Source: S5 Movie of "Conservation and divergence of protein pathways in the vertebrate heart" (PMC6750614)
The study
The authors compare the heart proteomes of pig, mouse and two frogs, then use TALENs to mutate one secreted protein, Kcp, in Xenopus laevis and examine the hearts of the froglets.

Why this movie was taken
To image the heart of a sedated froglet (Stage 64) by thoracic ultrasound (Vevo 2100), in a sagittal plane through the ventricle. Genotype is unsure: the caption and file order say wild type, but the label in the frames reads "f2-29-8 null", which suggests a Kcp mutant (29 bp deletion), so the S5 and S6 files may be swapped. The caption says Doppler, but the two frames seen are grey-scale only, with no colour; brightness is echo strength. Single panel; depth scale at right, 1 to 10 mm; printed frequency 48 MHz. Below are yellow and green monitor traces with a BPM readout, not explained in the paper. The counter runs from 1 to 1000 frames, marked 1/8X; no clock in seconds is printed.

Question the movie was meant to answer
How do the ventricle and the blood in it move in this animal?

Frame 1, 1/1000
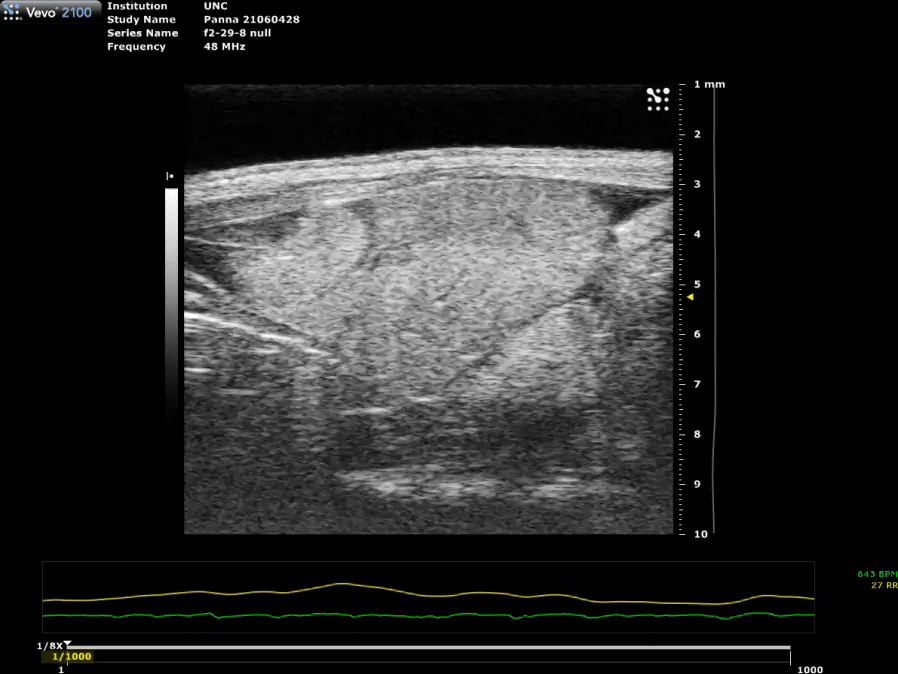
The system is a froglet's heart, beating just beneath the chest wall. A frog has two atria, which receive blood from the body and from the lungs and skin, and one undivided ventricle, which ejects through the conus arteriosus. The ventricular wall is largely a sponge of muscular trabeculae. In diastole blood fills the spaces between them, and in systole the trabeculae draw together and squeeze it out, while valves prevent backflow. Kcp is a secreted protein that, in other work, modulates BMP and TGF-β signalling. The recording asks how wall and blood move in this animal, which may be a Kcp mutant, as the frame label suggests, or wild type, as the caption says.

Under the bright layered body wall, a broad speckled mass about 3 to 7 mm deep is probably the ventricle, with a rounded lobe beside it that could be an atrium or the outflow tract. Frog red cells are nucleated and can scatter strongly at this frequency, so blood and spongy muscle may look alike; no clear lumen separates them here. The ventricle is perhaps relaxed and full, but one frame cannot fix the phase. Dark wedges at its margins may be pericardial fluid. The 643 BPM readout is implausibly fast for a frog, so wall motion must supply the rhythm.

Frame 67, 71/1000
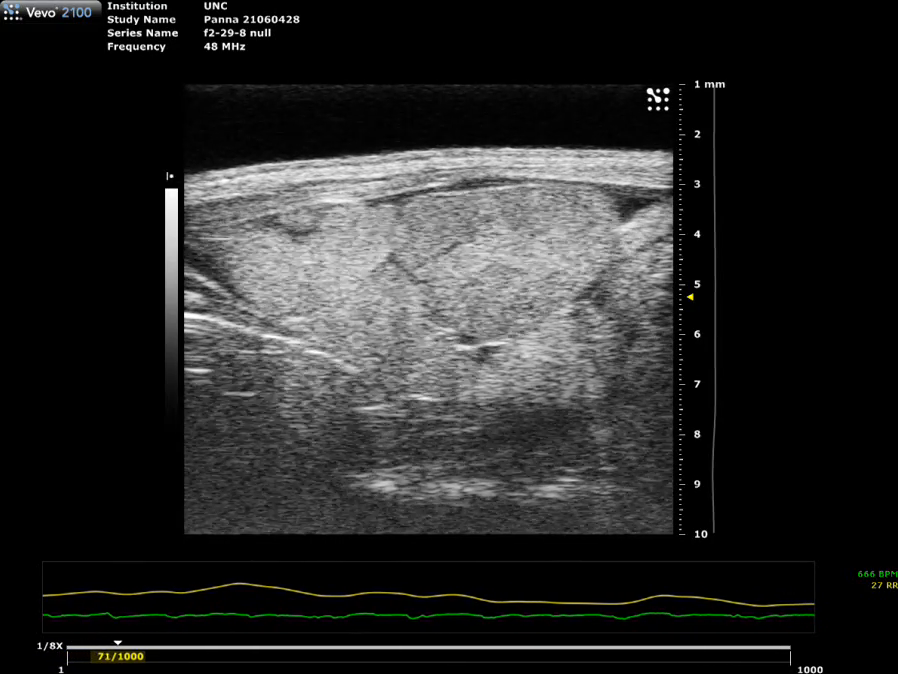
The ventricle takes its last filling and then goes into systole. Until about clock 40 it stays close to the body wall, while its base still advances into the rounded lobe, by roughly half a millimetre and more at depth. Then its front surface draws inward, slowly at first, and a thin dark cleft, probably pericardial fluid, opens beneath the chest wall. The base reverses and retreats from the lobe, its border sharpening, and the deep margin rises to about 6 mm, so this is shortening along several directions rather than the whole heart being shifted.

As the ventricle shrinks, the neighbouring lobe widens into the space it gives up. This could be an atrium filling with venous blood, helped by the withdrawing ventricular base, or the outflow tract distending with ejected blood; without flow colour I cannot tell. The darker band along the ventricle's front may be thickening muscle around a brighter, blood-rich core.

I earlier assigned the whole mass to the ventricle, but its deeper part next to the lobe now seems to belong to the filling chamber.

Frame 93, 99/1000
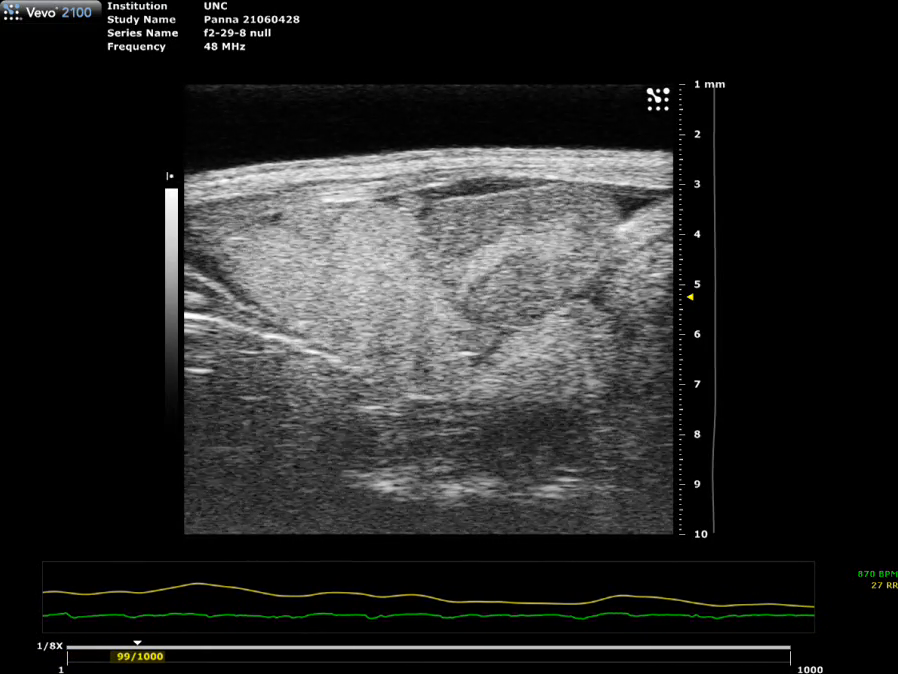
The ventricle is still in systole, squeezing blood out of its spongy wall. Its front surface draws further from the chest wall, widening the fluid cleft for most of the interval and then levelling off, while its border with the neighbouring chamber retreats by roughly 0.4 mm.

Inside, the broad bright core narrows to a curved band between darker tissue in front and behind. The dark tissue holds its speckle pattern increasingly well from frame to frame, while the core's speckle keeps reshuffling. That is how compacting muscle around moving blood should look, and it makes a change in muscle-fibre angle a weaker explanation, although movement through the imaging plane can also reshuffle speckle.

The adjoining chamber keeps expanding into the vacated space, and its central speckle reshuffles as fast as any in the heart, as expected of blood streaming in. Its breadth, comparable to the ventricle's, and its steady filling favour an atrium receiving venous return over the narrower outflow tract, though no valve or flow direction is resolved. The BPM readout jumps to 870 during this single smooth contraction, so it is not following the heartbeat.

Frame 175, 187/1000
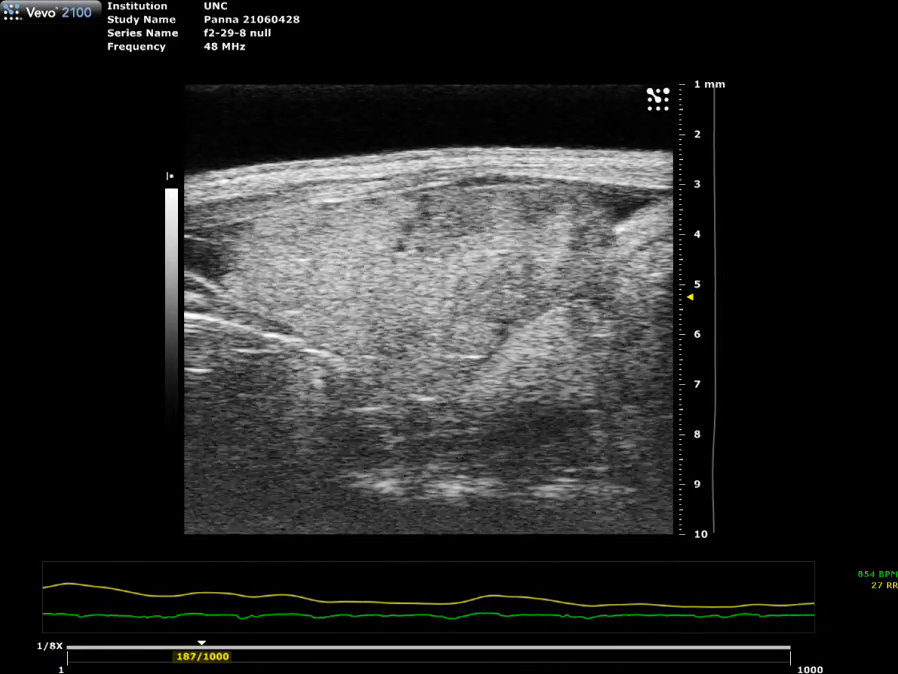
The ventricle passes from systole into relaxation and begins to refill. Its front surface stays almost fully withdrawn until about clock 129, then swings back toward the chest wall; by 187 the fluid cleft has lost more than half its depth. Its front border with the neighbouring chamber advances about 0.4 mm into that chamber, so the ventricle is re-expanding in more than one direction.

Bright speckle spreads into the darker tissue on both sides of the central band, and the border between the two chambers blurs deeper down. The newly bright tissue loses the stable pattern it had in late systole, and restless speckle reaches from the deep junction of the chambers along the ventricle's central band. Blood is therefore probably crossing the atrioventricular opening and re-entering the spaces between the trabeculae as they spread apart.

The neighbouring chamber does not narrow along its front. Its far front margin moves away from the ventricle by nearly a millimetre, more than the base advances, so the lobe is still taking in blood or being pushed along. Filling during ventricular systole and staying full as the ventricle relaxes suits an atrium better than the outflow tract; no valve or directed flow is resolved.

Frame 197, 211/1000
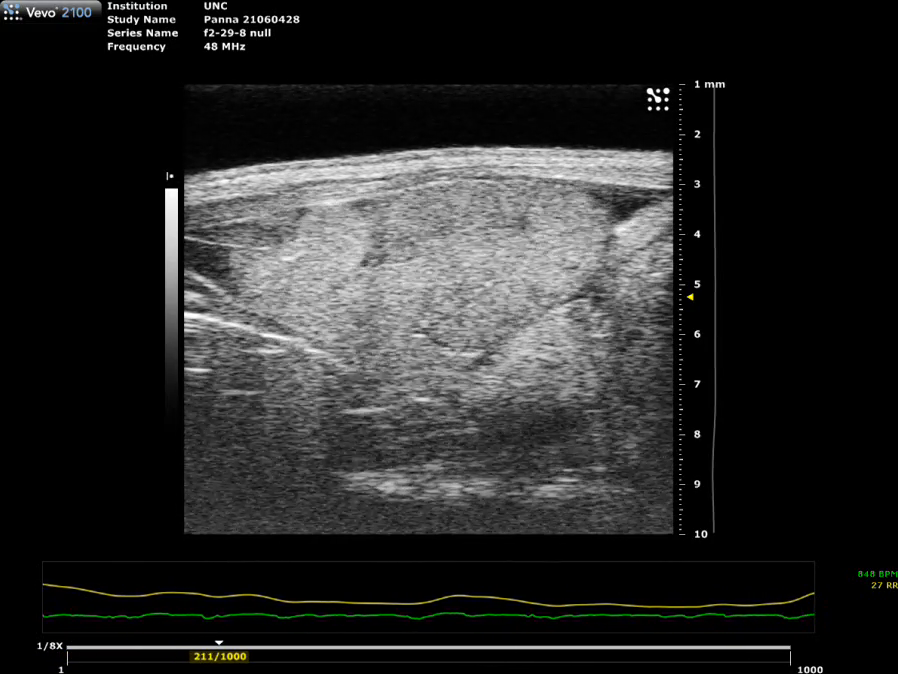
The ventricle makes its quickest re-expansion, and the atrium begins to empty into it. The front surface swings out fastest near clock 191, just after the last frame of slow refilling, and reaches the chest wall by about 205. Echo-rich speckle replaces the dark patch beside the ventricle's deep wall, fastest near 198, and the front wall brightens more gradually. Blood is probably re-entering the spaces between relaxing trabeculae; the newly bright regions reshuffle from frame to frame, as moving blood would.

The ventricle's front border advances about half a millimetre into the atrium. The atrium's far front margin, until now moving outward, turns at about 195 and then pulls inward, quickest near 208, leaving a dark gap that may be pericardial fluid. This suggests atrial contraction. Because the turn comes so close to the ventricle's fastest swing, the atrium may drive this rapid filling rather than merely top it up, but passive emptying or movement through the imaging plane could look similar.

Near the deep junction of the chambers, short bright echoes separate around a dark slit by 202, then shift toward the atrium and stretch into a thin curved line. These could be atrioventricular valve leaflets or a fold of wall; flow direction is not resolved.

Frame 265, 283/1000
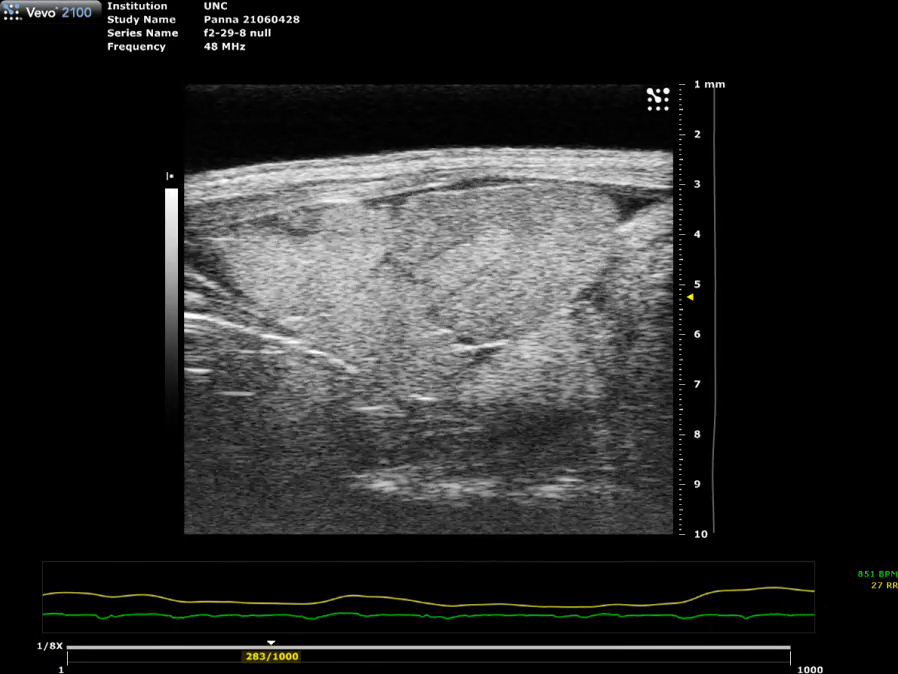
The ventricle takes its last blood from the atrium and then starts its next systole. Its front surface is already against the chest wall, but its base keeps advancing into the atrium until about clock 245, by roughly 0.4 mm in front and nearly a millimetre at depth, while the atrium narrows. This is what an atrium emptying into the ventricle should produce, and it enlarges the ventricle mainly along its length. Ventricular speckle becomes nearly uniform and reshuffles throughout, as expected if blood fills the spaces between relaxed trabeculae.

The base reverses at about 255, with little or no pause. Darker tissue reappears around a bright oblique core, and a thin fluid cleft opens beneath the chest wall by 271 and lengthens by 283. The trabeculae are probably shortening and closing together before the outer surface has moved far. The atrium widens again as its border with the ventricle retreats, so the chambers' alternation repeats, strengthening the atrial reading.

The deep bright line rises with the ventricle's deep wall and now borders a dark slit, so it fits a wall–pericardium interface better than the valve leaflets I suggested. The cleft's return puts one beat at very roughly 200–240 counts, but without a clock in seconds this gives no heart rate.

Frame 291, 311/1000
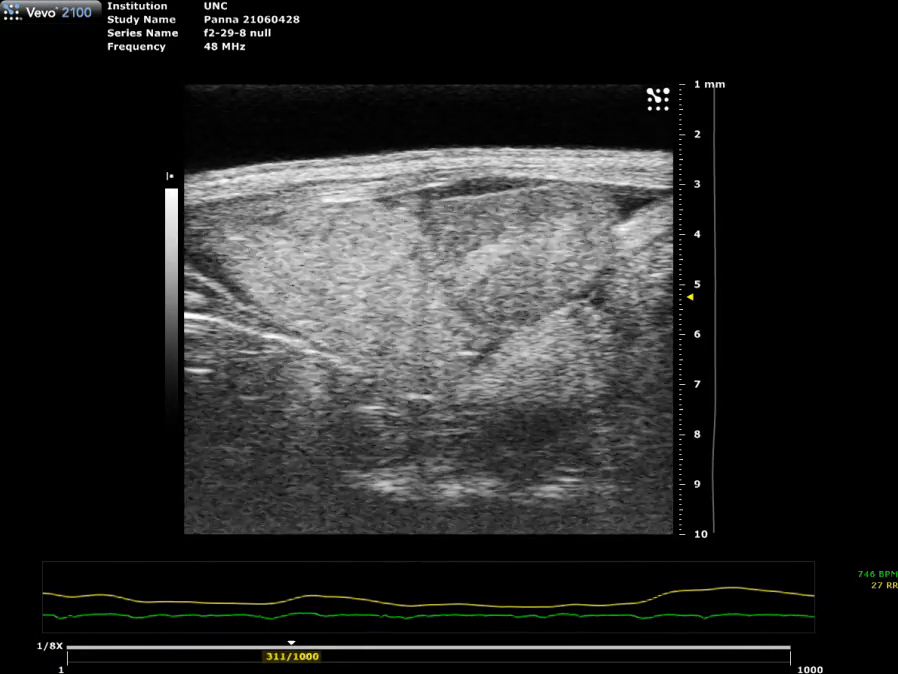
The ventricle drives through the main part of its second systole, and most of the visible shortening is at its base. Its border with the atrium retreats steadily, by roughly 0.3–0.5 mm, while its front surface withdraws only about 0.15 mm and deepens the fluid cleft. The muscle is therefore pulling the base toward the rest of the ventricle, as well as squeezing inward.

Darker tissue thickens in front and behind, leaving the bright core as a narrow oblique band, the same pattern as in the first beat. That repeatability supports trabeculae closing together and expelling blood, although fibre angle may still contribute.

The atrium expands into the vacated space, and speckle also replaces the dark gap at its far front margin as a rounded lobe of the chamber swells back into it. It is probably filling with venous blood, helped by the retreating base. The dark slit lengthens along the ventricle's deep wall, further favouring a wall–pericardium interface over valve leaflets. Ejection itself is not resolved.

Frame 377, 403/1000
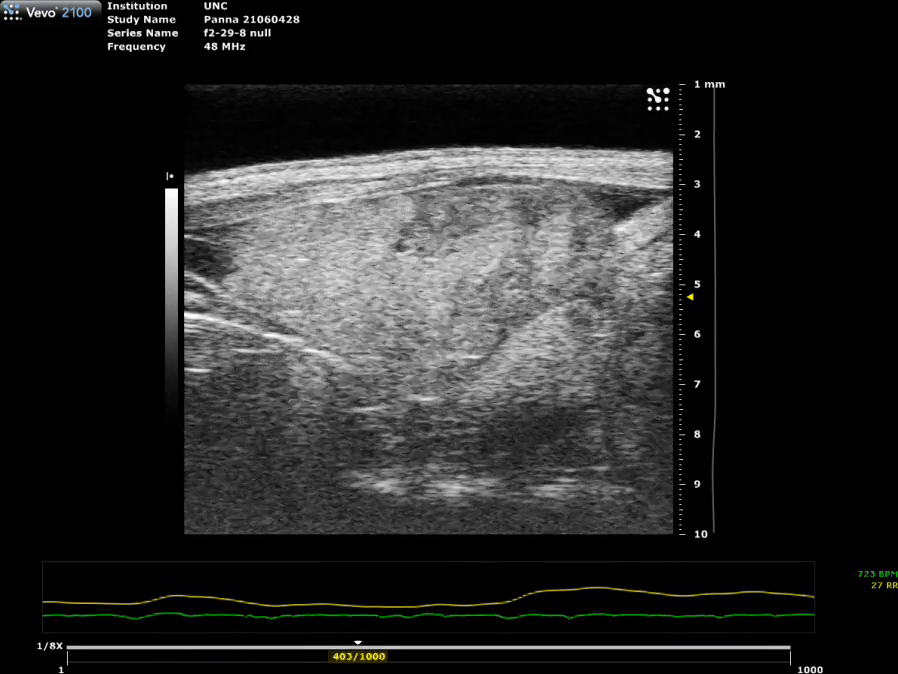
The ventricle completes its second systole and starts to refill. Its base and front surface stay nearly fully withdrawn until about clock 343, while the bright core narrows between darker muscle; from about 356 the fluid cleft thins, and by 403 it has lost more than half its depth. In the first beat, the front surface began its return after about 129, so the interval remains near 200–240 counts.

Refilling looks directional. Bright speckle extends from the atrial side along the ventricle's centre by 388, then branches into streaks reaching the front wall by 403, with dark tissue between them. Its pattern reshuffles from frame to frame, whereas the dark tissue stays stable, so this probably shows blood entering the spaces between relaxing trabeculae.

A small dark notch sharpens where the front ventricular wall ends against the atrium, and the brightening passes just deep to it, so it may mark the front lip of the atrioventricular opening. The atrium's far front margin moves away from the ventricle rather than inward, so no atrial squeeze has begun and this early filling seems to rely mainly on ventricular relaxation; flow direction and speed are not resolved.

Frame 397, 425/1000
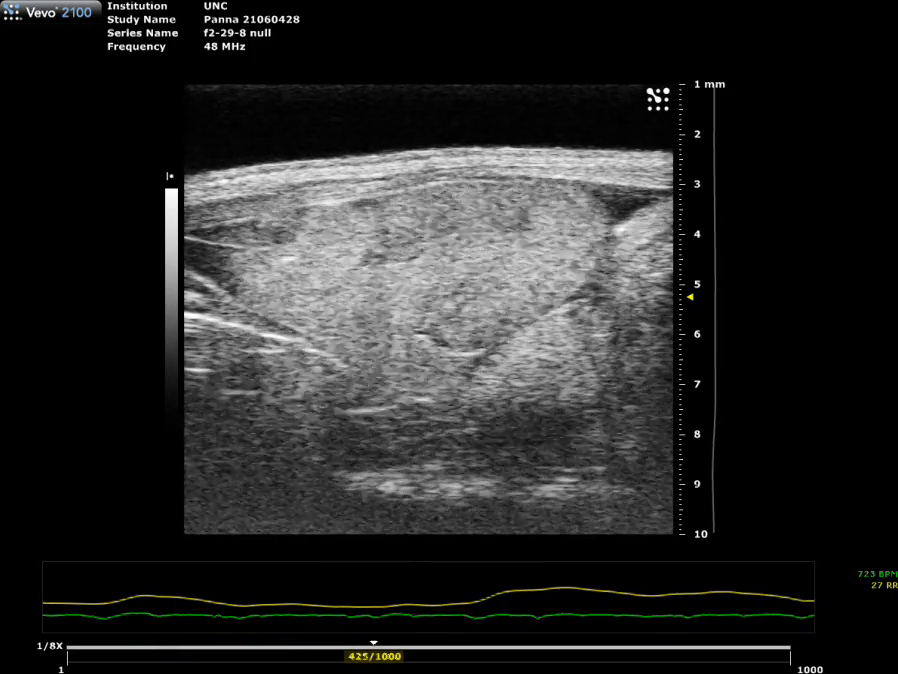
The ventricle completes most of its refilling, and the atrium enters its emptying phase. The front surface makes its quickest outward swing near clock 407. Between 403 and 416 the separate bright streaks merge as speckle spreads through the front wall and toward the far end. The darker patch beside the deep wall fades last, fastest near 414, and by 425 the ventricle is nearly uniform and lies against the chest wall. Blood is probably filling the remaining spaces between relaxed trabeculae.

The notch at the front of the ventricular base moves up toward the chest wall and then toward the atrium as the base advances by about half a millimetre. The atrium's far front margin turns at about 412 and draws inward quickest near 422, leaving a dark gap in place of its speckle, the same squeeze seen near 195–211. Its return at this phase, about 215 counts later, favours atrial contraction, which may already assist the rapid late filling; through-plane motion remains possible.

Near the deep junction, a dark slit opens beside the bright echoes by 421, then thins as they stretch toward the atrium. Because the blood appears bright here, fluid in a wall fold or the atrioventricular groove fits better than an open orifice, but leaflets cannot be excluded.

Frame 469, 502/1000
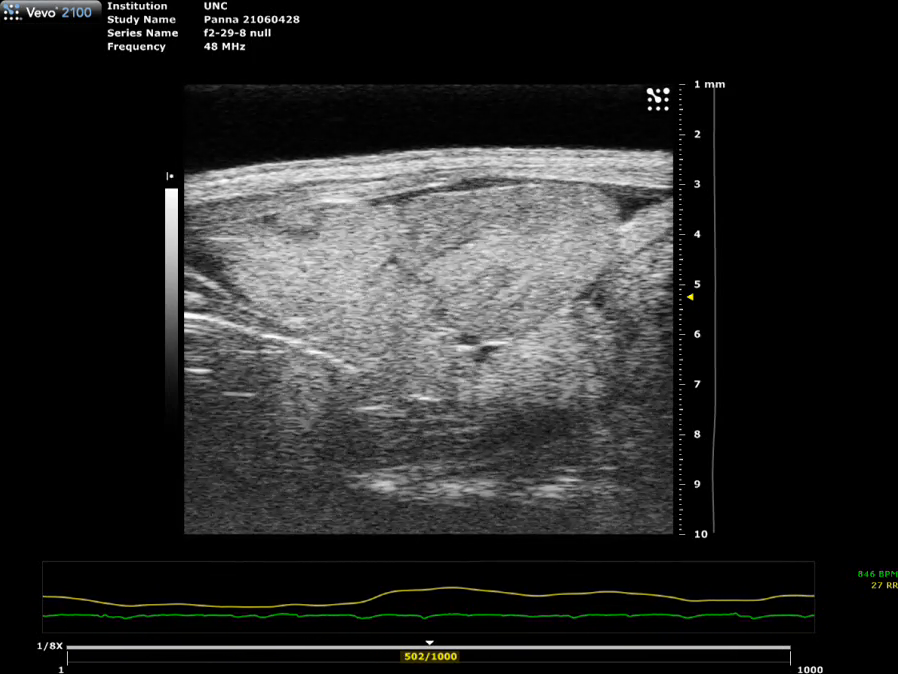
The ventricle finishes filling and enters its third systole. Its front surface is already against the chest wall, but its base, tracked by the dark notch, keeps advancing into the atrium until about 451–463, by roughly half a millimetre in front and about a millimetre at depth. The atrium narrows meanwhile, so its emptying is probably lengthening the ventricle, which stays uniformly speckled. The base then reverses, retreating by nearly a millimetre by 502.

Contraction shows inside first: thin dark oblique lines appear by 476 and sharpen by 489, running from near the notch into the ventricle, probably muscle bundles drawing together. The fluid cleft is thin at 489 and wide by 502, with darker front muscle over a brighter core. Shortening at the base therefore precedes clear withdrawal of the front surface.

The atrium widens as the base retreats, and speckle replaces dark tissue at its far front margin by 502, probably venous refilling. The deep bright echo rises and a dark slit reopens beside it, repeating the previous beats and favouring groove or pericardial fluid. Cleft openings at about 271 and 489 narrow the beat to roughly 220 counts.

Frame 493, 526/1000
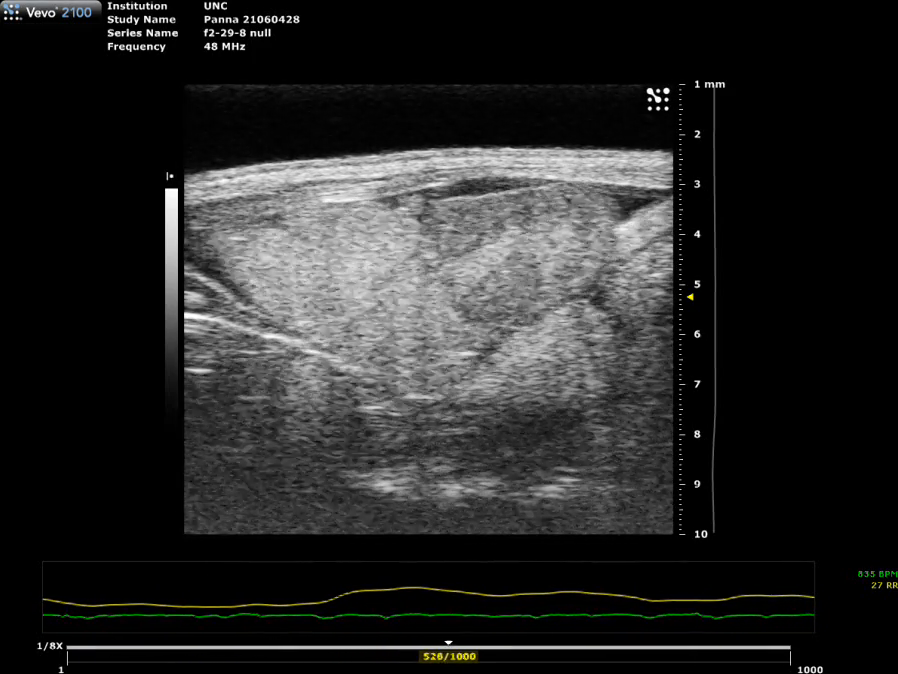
The ventricle drives through the main part of its third systole, with basal and inward shortening together. Its front border with the atrium retreats by roughly half a millimetre, mostly before about clock 515, while the front surface keeps withdrawing and the fluid cleft deepens.

The front muscle darkens first, with a sharp edge by 515. The darker zone behind the bright core emerges from about 511 and is clearest by 526, leaving the core as a narrow oblique band. The trabeculae are probably closing together and squeezing blood toward the outflow, although fibre angle may contribute and ejection is not resolved. The state at 526 closely matches that at 311, consistent with a beat of about 215 counts and little beat-to-beat variation.

The atrium fills the vacated space, and speckle replaces the last dark tissue at its far front margin, as expected of venous filling aided by the retreating base. The dark slit at the ventricle's deep wall narrows to a line as the neighbouring tissues close around it, consistent with fluid displaced from a groove.

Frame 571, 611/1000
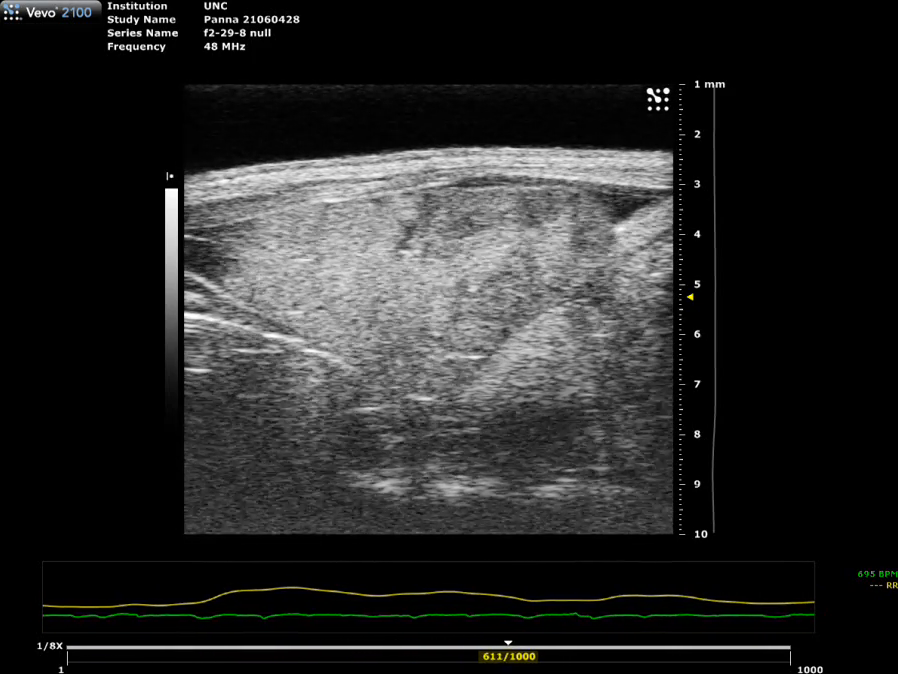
The ventricle finishes its third systole and begins to refill, apparently by relaxing rather than by being pushed from the atrium. Until about clock 556 its front surface stays withdrawn, with the fluid cleft open and the bright core pressed between darker muscle. From about 571 the cleft thins clearly, to a little over half its full depth by 611. The second beat reached the same stage between 388 and 403, so the rhythm still fits roughly 215 counts.

Speckle enters first from the atrial side, just deep to the notch at the ventricular base, broadens the core by 596, and reaches the front wall as separate streaks by 611. Blood is probably spreading between loosening trabeculae, though fibre angle may contribute. The front muscle and a deeper patch remain dark.

The notch lengthens, then drifts about 0.2–0.3 mm toward the atrium as the base re-extends. This supports it as the front lip of the atrioventricular opening, but a groove in the wall would look similar. The atrium stays broad, and its far front margin moves away from the ventricle by most of a millimetre, so no atrial squeeze has begun.

